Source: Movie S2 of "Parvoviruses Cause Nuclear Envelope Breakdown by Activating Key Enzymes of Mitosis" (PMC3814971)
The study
The authors examine how parvoviruses, small non-enveloped DNA viruses, interact with the nuclear envelope, using infected cells, permeabilized cells, frog oocytes and microinjected cells.

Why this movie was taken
It is the virus condition of a live microinjection experiment in U2OS cells (human cell line). About 100 particles of parvovirus H1 were injected into the cytoplasm together with two inert fluorescent markers of different size. Left panel, yellow: 40 kDa dextran (about 10 nm across). Right panel, violet: unrelated IgG antibodies (150 kDa, about 15 nm). Both panels show the same cell. The virus itself is not labelled, and there is no marker for the nuclear envelope or DNA. Companion movies show the markers without virus and with calcium. Confocal time-lapse, one frame per 15 s; the printed clock runs from 0 to 300 s, and the label '+ PV' means parvovirus added. Images are bleach corrected. Scale bar 10 µm.

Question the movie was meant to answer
After injection with H1, how are the two markers distributed between cytoplasm and nucleus over time, and do they behave alike?

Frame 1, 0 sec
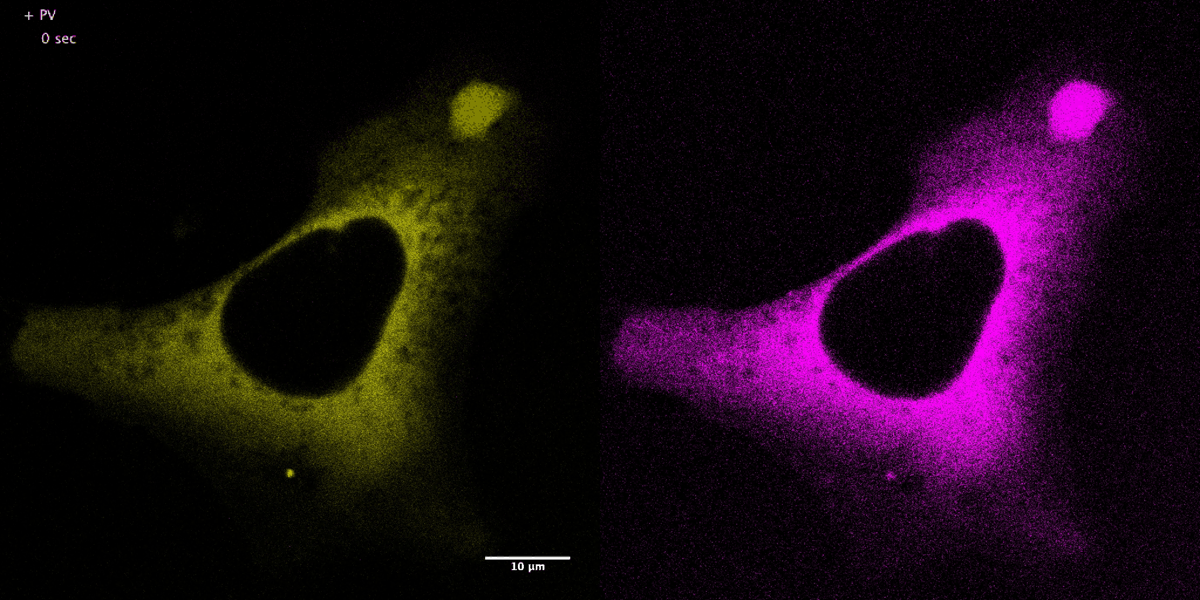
The nuclear envelope of this U2OS cell is still keeping both injected markers in the cytoplasm. The dextran and the IgG surround the nucleus and end sharply at its edge, leaving the interior near background, so there is no sign yet of a large breach.

The envelope is a double membrane, normally crossed through nuclear pore complexes. Their disordered FG-repeat proteins let small molecules diffuse through, slow molecules increasingly above roughly 30 to 40 kDa, and pass larger cargo efficiently only with transport receptors. The 40 kDa dextran therefore sits near the passive limit and may leak in slowly even through normal pores, whereas IgG, lacking an import signal, should stay out. Entry of dextran alone would fit slow leak or a modest change in permeability; entry of both would point to wider openings, either breaks in the membrane or severely altered pores. The movie tests whether H1, itself unlabelled, provokes either.

Both markers have already spread through the cytosol, so diffusion there is fast, while small dark spots are probably vesicles or other organelles that exclude them. The nucleus is indented on one side, with cytoplasm filling the notch. The intense peripheral patch containing both markers is possibly the injection site or a thick protrusion.

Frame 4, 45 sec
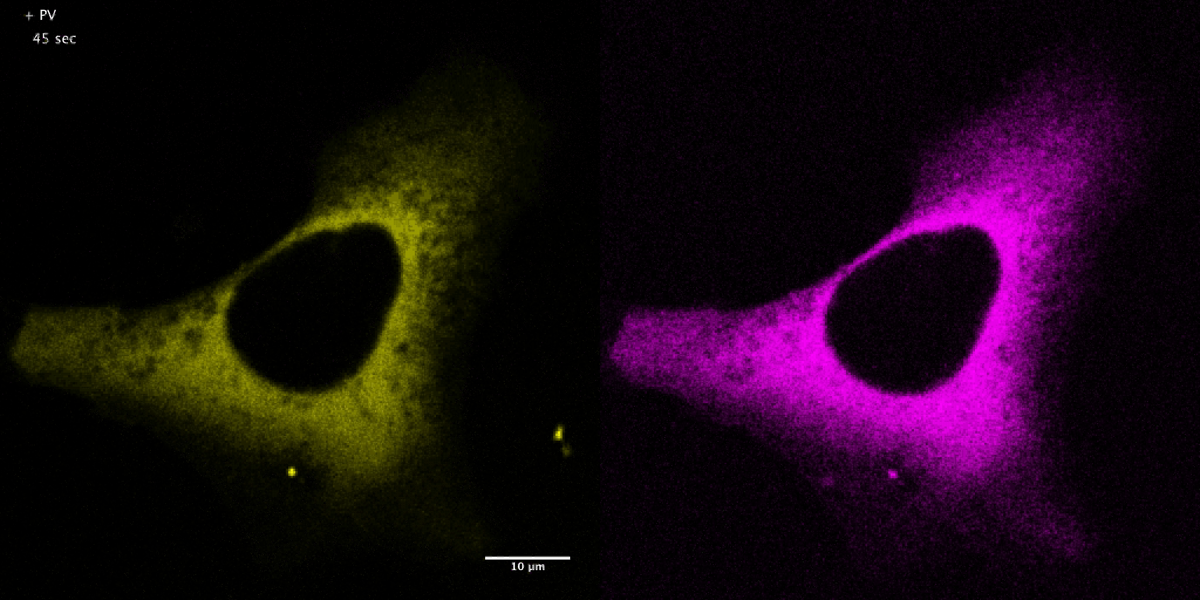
The envelope still excludes both markers after 45 seconds: dextran and IgG stop sharply at the nuclear edge, and the interior stays near background. Even the dextran, near the passive limit of the pores, has not visibly accumulated, so normal leak is slow on this scale. H1 has not yet produced an opening large enough to detect here, although small or local ones could be missed.

The main change is at the cell margin, where the bright patch shrinks steadily and is gone by 45 seconds. A free pocket of injected solution should disperse within seconds and lose its edge, so its defined outline favours a bleb, organelle-poor cytoplasm pushed out under a detached membrane and probably now pulled back by cortical actomyosin. Sinking out of the focal plane is also possible. The nuclear outline becomes slightly smaller and its notch shallower, from either mild shape change or focal drift, with no accompanying marker entry.

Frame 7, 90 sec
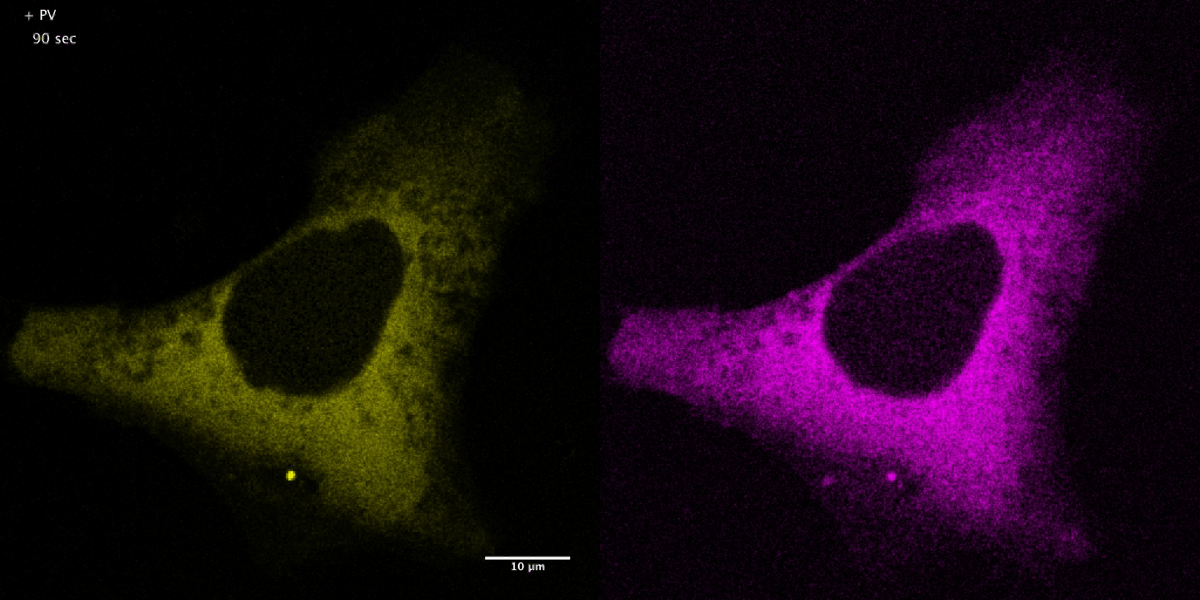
The nuclear envelope is starting to lose its barrier function: between 75 and 90 seconds both dextran and IgG enter the nucleus, reaching about 11% of the adjacent cytoplasm from 2% or less. IgG should not pass intact pores without an import signal, so its entry alongside dextran argues against simple slow leak and for wider openings, either membrane breaks or severely altered pores.

A trace of dextran is already above baseline at 75 seconds when IgG is not. This is weak evidence for a size-dependent lead, because the dextran panel also shows the new cell outline one frame before the IgG panel, so the two are probably not sampled at the same instant. The haze is nearly even, with no plume from one site; both molecules can probably spread across a nucleus within seconds, so 15-second sampling cannot say whether there are one or many openings. The nucleus is still far dimmer than the cytoplasm, so crossing the envelope remains limiting.

As entry begins, the nuclear section abruptly widens by roughly 10%, its notch deepens again, a small bulge appears at the lower nuclear edge, and markers brighten in the cytoplasm near the lower cell margin while dimming around the nucleus. A focal shift, or a real change in cell shape, therefore explains much of the perinuclear dimming. Attributing the leak to H1 requires the virus-free control.

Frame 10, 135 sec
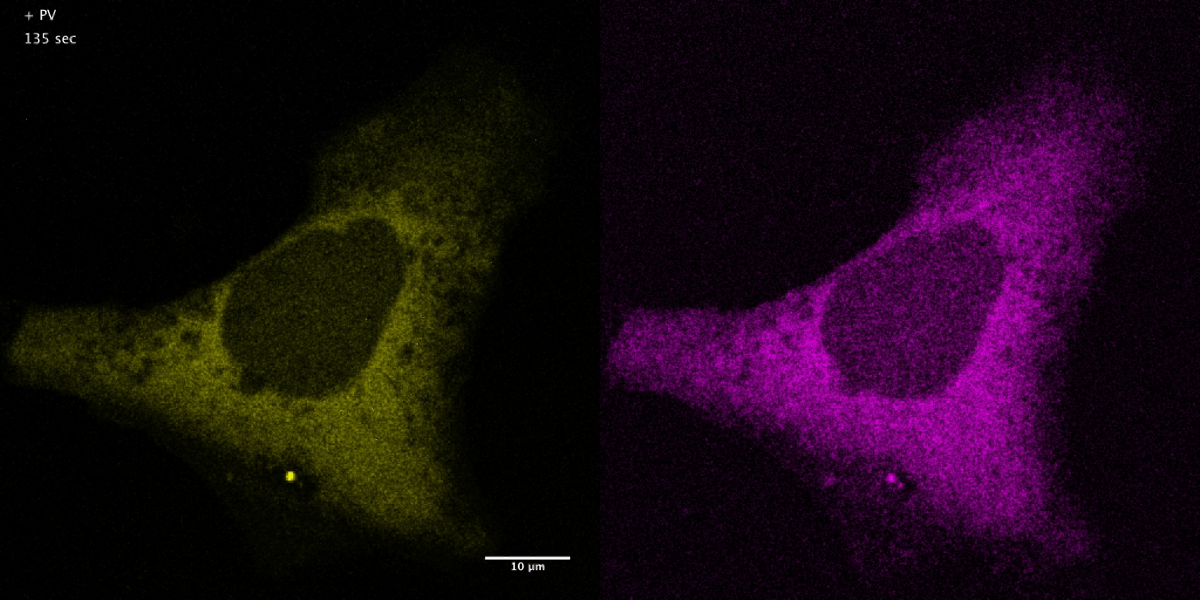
The nuclear envelope is now clearly leaky, and the nucleus fills steadily with dextran and IgG together. Each frame since 90 seconds shows a brighter nucleus, and by 135 seconds it reaches roughly 0.4 of the adjacent cytoplasmic level: about 0.36 to 0.43 for dextran and 0.44 to 0.50 for IgG, depending on the cytoplasm chosen. The nucleus now holds about 13% of the whole-cell signal of either marker, up from 4 to 5% at 90 seconds, while its outline stays nearly constant. Real transfer into the nucleus explains this better than a focal shift, although the IgG signal of the whole section also falls, so not all cytoplasmic dimming is redistribution.

An intact FG-repeat barrier should slow IgG far more than dextran. Their similar filling, with no lag for IgG, points to openings well above 15 nm, though severely damaged pores are not excluded. The envelope has not vanished: its edge still holds a step in concentration, and filling over tens of seconds suggests a limited open area. In other work, the related parvovirus MVM caused breaks in the nuclear envelope (PMC4113798); H1 may do likewise here. A small pocket at the lower nuclear edge stays dark to dextran as the nucleoplasm brightens, probably a separate organelle or vesicle rather than nucleoplasm.

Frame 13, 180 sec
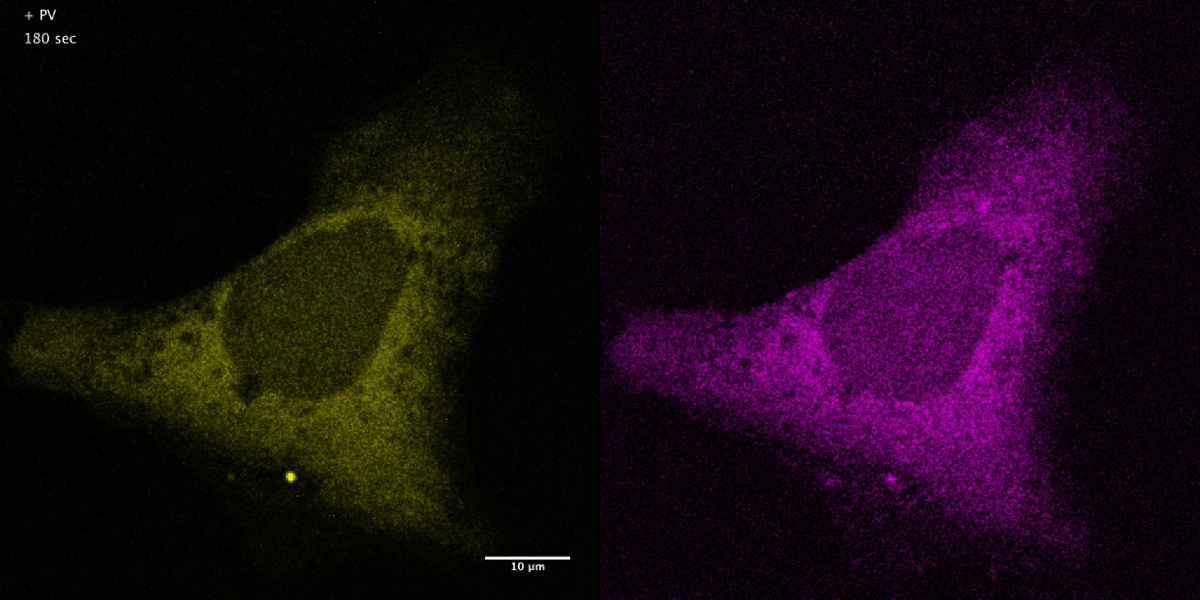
The nuclear envelope stays leaky, and the nucleus keeps filling with both markers from 135 to 180 seconds. The nucleus-to-cytoplasm ratio climbs to about 0.65 to 0.73 for IgG and 0.53 to 0.63 for dextran, and the IgG edge is now soft. As a share of the whole-cell signal, the nucleus holds nearly the same fraction of each, about a fifth, so the two markers are still moving together. No resealing is seen. In other cells ESCRT-III closes nuclear ruptures, but usually over minutes, so open holes at this stage are unsurprising.

IgG keeping pace or better strengthens the case against a size-selective sieve. Even through wide holes it should diffuse slightly slower than dextran, so its small apparent lead may reflect out-of-focus light, display scaling or weak nuclear binding. The nucleus keeps its outline, including the notch at its upper edge, which argues against wholesale envelope disassembly. The pocket at the lower edge is now darker than the nucleoplasm in both markers, and a second dark pocket is emerging at the opposite upper flank, supporting separate membrane-bound compartments.

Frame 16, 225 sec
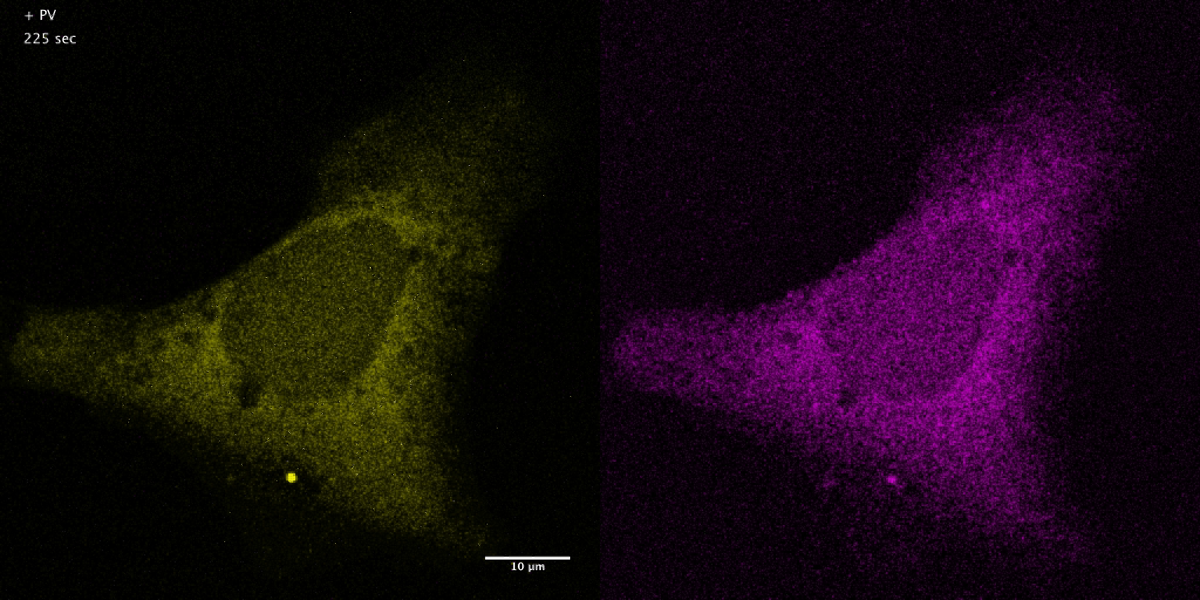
The nucleus is approaching equilibrium with the cytoplasm for both markers, so the openings have stayed passable to IgG. From 180 to 225 seconds the nucleus-to-cytoplasm ratio next to the envelope rises to about 0.75 for IgG and 0.68 for dextran. The boundary is fading but still readable in both, most clearly where brighter cytoplasm lies along the flanks. For IgG this rise comes from the cytoplasm dimming while the nucleus holds steady, because the whole-cell IgG signal is falling despite bleach correction; the share held by the nucleus still grows, to about 24% for both markers. As the concentration difference shrinks, net entry should slow even if the open area is unchanged, so slower filling from here would not by itself mean resealing.

IgG again looks at least as equilibrated as the smaller dextran, the reverse of what a size sieve predicts, though the near-identical nuclear shares caution against reading a true IgG lead. The nuclear outline holds its shape, so the envelope is perforated rather than dismantled. The pocket at the lower nuclear edge now stands out as dark to IgG as well as dextran, and a second has become distinct on the upper flank, fitting sealed vesicles or organelles that the leak has not opened.

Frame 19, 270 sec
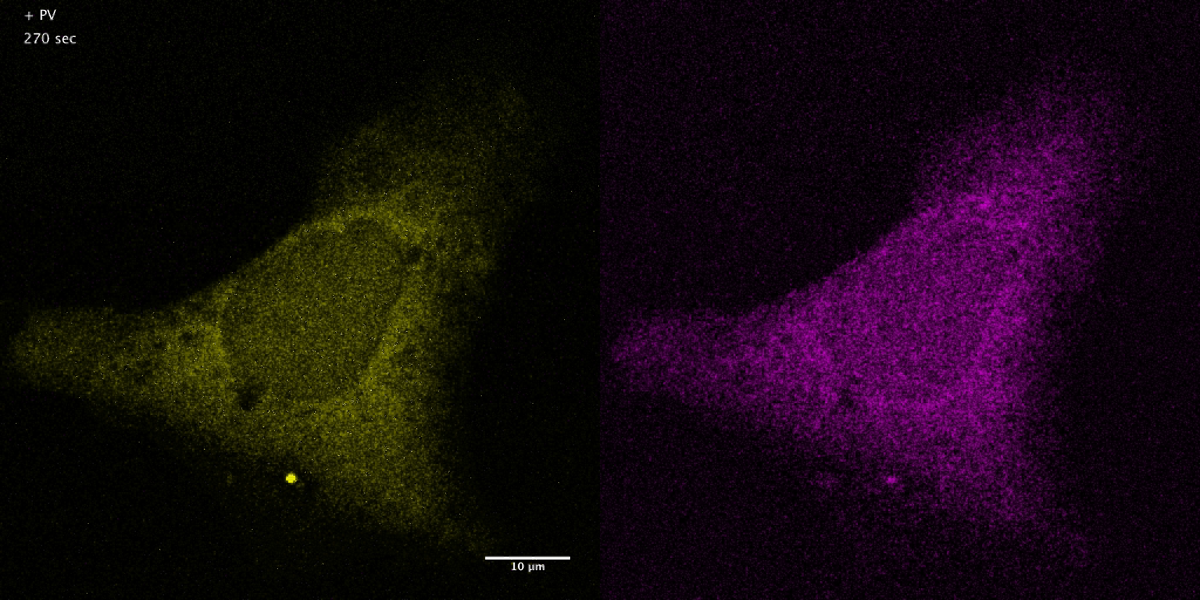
The nuclear envelope remains open, and the two compartments are close to equilibrium for both markers. From 225 to 270 seconds the nucleus-to-cytoplasm ratio beside the envelope rises by a similar amount for each, to about 0.84 for IgG and 0.79 for dextran. The IgG edge is now hard to trace through the noise and survives mainly as slightly brighter cytoplasm on the flanks; the dextran outline is still readable.

Net entry is probably slowing because little gradient is left to drive it; these frames cannot show whether the openings have begun to reseal. The remaining difference between the markers is small. It cannot come from pore size or chromatin crowding, both of which should hold back IgG more, so channel differences in noise, scaling and out-of-focus light, or weak IgG binding in the nucleus, are likelier explanations.

The nucleus keeps its outline, and the pockets at its edge stay dark to dextran and darker than their surroundings in IgG. Permeabilization has neither dismantled the nucleus nor visibly opened those neighbouring compartments.

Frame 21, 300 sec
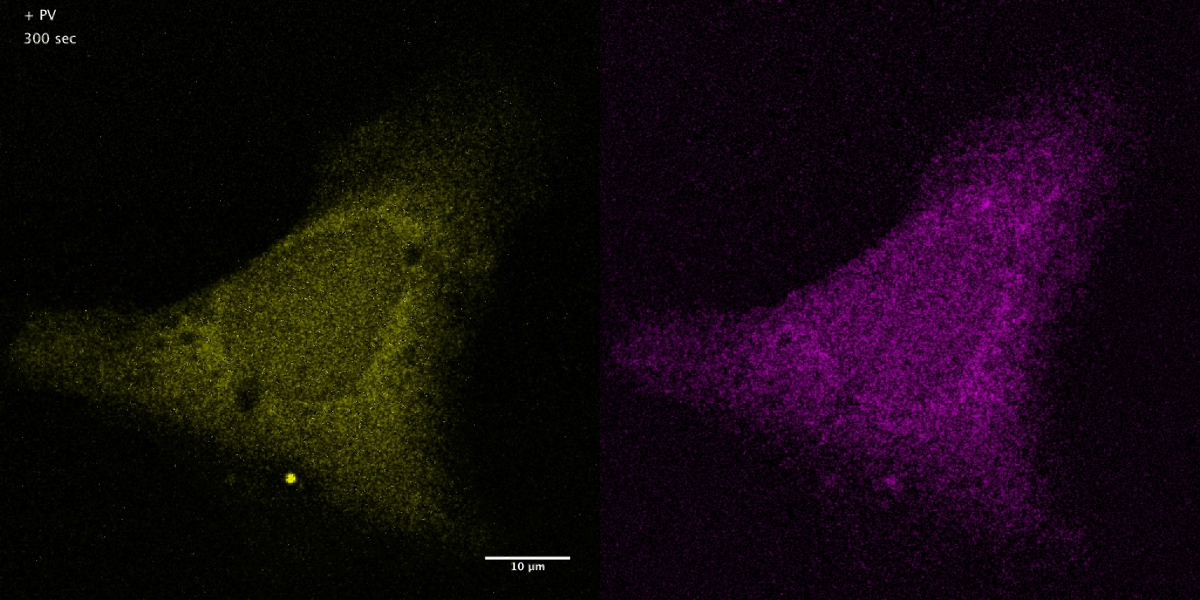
The nuclear envelope is still open to both markers as the movie ends. From 270 to 300 seconds dextran edges up to about 0.85 of the adjacent cytoplasm and IgG stays at about the same value, so the two finish alike; the dextran outline is merely easier to see. No resealing is visible, though with so little gradient left it could go unnoticed.

Overall, both markers were held out for about 75 seconds, then entered together without a size-dependent lag, which favours openings well above 15 nm. In the virus-free companion the nucleus stays dark to both for over 300 seconds, so injection alone need not cause this. In the calcium companion the nucleus also opens after a delay, but dextran clearly runs ahead of IgG, so a size-dependent lag is detectable when present. Each condition is a single cell here. The delay suggests that H1 must first reach the envelope and trigger something. With only about 100 particles, activated host enzymes or calcium released from the envelope lumen could amplify the effect, but neither is measured in this movie.

Both pockets beside the nucleus stay dark to dextran. They are faint in the noisy last IgG frame, but the lower one was clearly dark to IgG just before, so it has probably not opened to either marker.

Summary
The nuclear envelope separates nucleoplasm from cytoplasm. Its pore complexes let small molecules diffuse through, slow those near 40 kDa, and normally exclude IgG lacking an import signal. In this U2OS cell, the barrier held both injected markers in the cytoplasm until about 75 seconds. By 90 seconds a faint, nearly even haze of dextran and IgG filled the nucleus, at about 11% of the adjacent cytoplasm. The nucleus reached about 0.4 of the cytoplasmic level by 135 seconds for dextran and slightly more for IgG, about 0.7 by 225, and about 0.85 for both markers at 300. Only a small step then remained.

The nucleus kept its outline, so the envelope became permeable without wholesale disassembly. Joint entry favours openings well above 15 nm, either membrane breaks or severely altered pores. Slow filling suggests a limited open area. No resealing was visible, but the shrinking gradient would hide it. H1 probably triggered the change, since the nucleus in the virus-free companion stayed dark to both markers. Host enzymes or calcium may be involved, but neither is measured here.

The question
Both markers begin cytoplasmic and become distributed across cytoplasm and nucleus, and they behave largely alike. The nucleus excludes both at 0 seconds, shows clear entry of both at 90, is well filled at 180, and is near equilibrium at 300. IgG shows no size-dependent lag. Its ratio to nearby cytoplasm runs slightly ahead of dextran between about 105 and 270 seconds, but the two end equal, and until about 270 seconds the nucleus holds almost the same share of each marker's whole-cell signal. The small lead could come from noise, display scaling, out-of-focus light or weak nuclear binding.

For this cell, the movie clearly answers the distribution question. It answers only partly whether the kinetics are identical: the whole-cell IgG signal falls by more than half despite bleach correction, the display hides very faint dextran, and the panels may not be sampled simultaneously. In the calcium companion dextran does run ahead of IgG, so a size-dependent lag would probably have been visible here. With one cell per condition, the virus-free companion supports but does not prove that H1 caused the leak.

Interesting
The nuclear section shrinks and its notch shallows up to 60 to 75 seconds, then as the barrier fails the section abruptly widens by about 10%, the notch deepens again and stays, and cytoplasmic marker shifts from around the nucleus toward the lower cell margin. The cell may be relaxing or settling as the envelope opens, or the focal plane may have moved. Confidence that this is biology is low. Three-dimensional imaging with labelled lamin and actin would test it.

Dark pockets form beside the nucleus: one appears as a bulge of its edge at 90 seconds and comes to lie beside it, and a second is distinct by about 225. They could be swelling vesicles or dilated endoplasmic reticulum, continuous with the envelope lumen. Their exclusion of dextran is secure and of IgG likely; their identity is not known. Similar dark pockets lie beside the nucleus in the virus-free companion, and one grows steadily, so injection or imaging may be enough to produce them. Luminal ER and endosome markers would identify them.

Entry starts after a delay of about 75 seconds and then proceeds steadily. H1 may need to reach the envelope and trigger a host step. The cell injected with calcium also shows a delay, longer than this one, before its nucleus opens, so part of the wait could lie in the host response rather than in virus travel. The delay is clear in this cell, its cause uncertain. Labelled virus, a calcium sensor and enzyme inhibitors could separate travel from triggering.

